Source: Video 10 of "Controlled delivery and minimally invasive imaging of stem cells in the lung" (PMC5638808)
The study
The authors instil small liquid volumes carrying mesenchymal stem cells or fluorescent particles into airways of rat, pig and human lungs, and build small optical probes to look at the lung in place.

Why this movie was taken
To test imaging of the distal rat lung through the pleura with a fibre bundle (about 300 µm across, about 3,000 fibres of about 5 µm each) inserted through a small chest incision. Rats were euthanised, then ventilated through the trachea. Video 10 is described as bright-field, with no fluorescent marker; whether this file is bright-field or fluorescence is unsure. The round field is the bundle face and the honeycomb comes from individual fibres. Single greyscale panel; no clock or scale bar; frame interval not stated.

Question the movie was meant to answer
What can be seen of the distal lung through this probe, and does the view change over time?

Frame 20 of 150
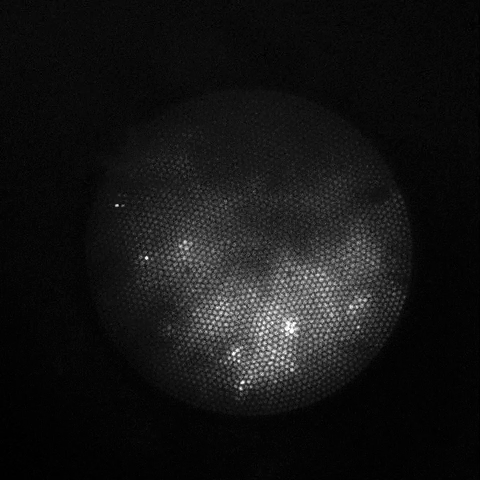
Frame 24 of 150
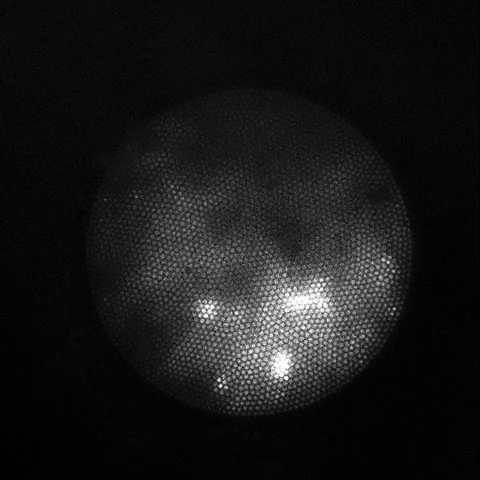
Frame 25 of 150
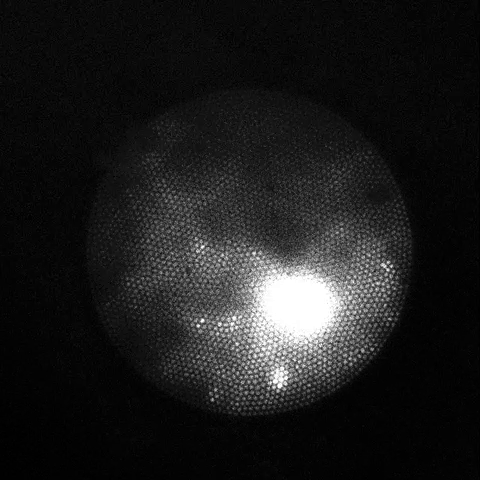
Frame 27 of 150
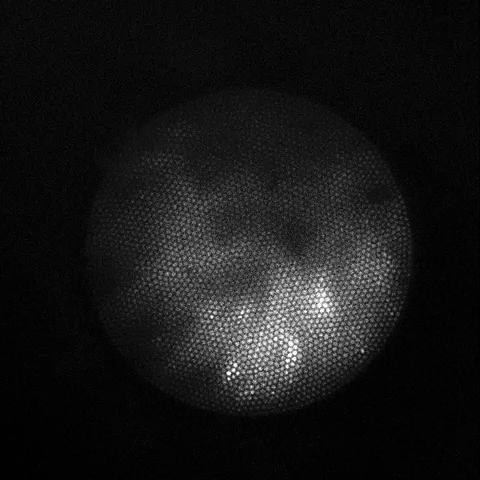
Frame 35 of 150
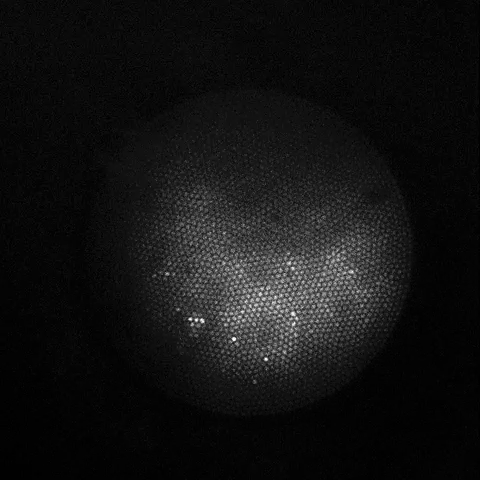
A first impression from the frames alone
The pleura seems to move the opposite way before every outward slide. Seen: in all four cycles the landmark that later makes the long slide first moves up and to the right, about 20 µm from its rest position, then reverses. Intermediate positions at frames 13, 52 and 90 fill in this path. Two neighbours toward the left rim shift in a similar direction, one by less. Distances are read by eye from the contact sheets, taking the face as 300 µm. The notes called this stage tilt or rearrangement, not a slide. Inference: the stroke may have two parts. A neighbouring region or the chest wall could move first and pull this patch backward before its own alveoli fill. Alternatively, the pleura could first tilt or retreat from the probe, or lose adhesion to it. Established: lung regions with different time constants fill out of step. I know of no basis here to choose between these causes.

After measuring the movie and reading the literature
Lung surface first shifts up, then back
In four of four ventilator breaths at one site in one dead rat, the patch of lung under the probe first shifts about 15 µm, mainly upward, while its image already begins to spread, and then most of the patch moves back down as the spreading continues; the cause was not tested.

The cause of this motion could not be tested: there is no pressure trace, no pleura-fixed bead and no second site, and neither other movie opened shows a ventilated lung surface.

What is seen is real. In 4 of 4 breaths the left landmark lights one fibre after the next, moves about 15 µm, mainly upward, and then runs left and down. Two resting glints hand over, which exaggerates the rightward jump and the reader's 20 µm. The honeycomb moves at most 0.05 px.

The motion belongs to the patch, not only to the glints. Registration checked on synthetic warps gives a shift of the centre of 6-7 px right and 15-17 px up, then back. With glints masked, the shift remains in 4 of 4 breaths. Of six sites tracked by three methods, five go up and then down in every breath; the upper site does not come back down. The horizontal reversal is patchy: the right site keeps moving right, and the left site's rightward step shrinks to 0-1 px without glints. "Opposite to the slide" is thus fair for the vertical motion of most of the patch, not for every direction or place.

The image begins to spread in the same frame as the shift in 4 of 4 breaths without glints, and within one frame with them. That argues against the patch being pulled back before its own alveoli fill, if spreading means stretch. In 3 of 3 complete breaths the return follows a similar path, within about 3 px at middle strain, though the limbs part by up to 8 px at high strain and the cycles do not close exactly. Eight matched frame pairs register well. Position therefore seems to depend mainly on lung state, as expected of a spreading surface sliding along a curved track (inference, about 60 %).

Tilt, retreat or loss of contact stays open (about 25 %): brightness falls 16-20 % with the shift. Other evidence is cautionary. Long chained tracks are poor, later displacements differ by up to twofold between methods, and the apparent strain far exceeds alveolar inflation in intact mice.

The source paper uses the movie to show air spaces; its text, Fig 6, captions and Supplementary Fig 9 describe no such motion. Displacement with expansion is already known (PMC4348649); only this small hook is left as new, and it is probably ordinary.

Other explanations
1. Pleura tilts, retreats or loses contact with the tip (about 25 %, alone or as contributor). For: brightness falls 16-20 % as the patch shifts and glints reshuffle; glints may be reflections. Against: diffuse texture shifts without glints in 4 of 4 breaths; brightness dips again on the return, so it is not a one-way detachment. Neither excludes a changing gap or angle.

2. A neighbour fills first and pulls this patch back before its own alveoli fill (about 10 %). Against: the image already spreads in the first shifting frames in 4 of 4, and deflation nearly retraces the path. A faster neighbour while this patch also fills is not excluded, and image spread is not proof of alveolar filling.

3. Different glints joined by eye (about 3 % as the whole account). True for part of the rightward jump, and the left site's rightward motion nearly vanishes without glints; the upward shift does not.

4. Camera or proximal-face motion: excluded, at most 0.05 px. Motion of the distal tip with the chest wall cannot be told from tissue sliding and is counted within the leading explanation.

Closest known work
Nearest, PMC4348649 (opened, passages): tracked alveoli in live intact mice, with pleural displacement of 86-513 µm by region and heterogeneous alveolar inflation. Same: displacement together with expansion at alveolar scale. Differs: X-ray, live mice, no hooked path in the passages read. Left as new: only the small onset hook and its state-dependent path at this site.

PMC7746832 (opened, passages): full-field surface strain in ventilated ex vivo pig and mouse lungs, heterogeneous, anisotropic, with hysteresis. Differs: whole-lobe scale, no onset reversal in the passages read.

PMC12829235 (opened, passages): landmark tracking of pleural sliding by ultrasound in humans; lateral amplitude at millimetre scale.

PMC4069582 (not opened, abstract): transthoracic endoscopy of subpleural alveoli in ventilated rats; similar access, measures alveolar size.

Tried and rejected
Glint mismatch: tested by fibre and by masking; explains part of the rightward jump, not the upward shift. Frame drift: rejected. Patch correlation without flat-field gave false zero motion at the rim, so fibre gain was removed and the method checked on synthetic warps. Direct 5-6 frame registration failed. Near-peak strain discarded for saturation. My first draft said points on the right do not reverse; a check shows they do vertically, and that is corrected. Eight literature searches found no report of the hook; the first draft said ten.

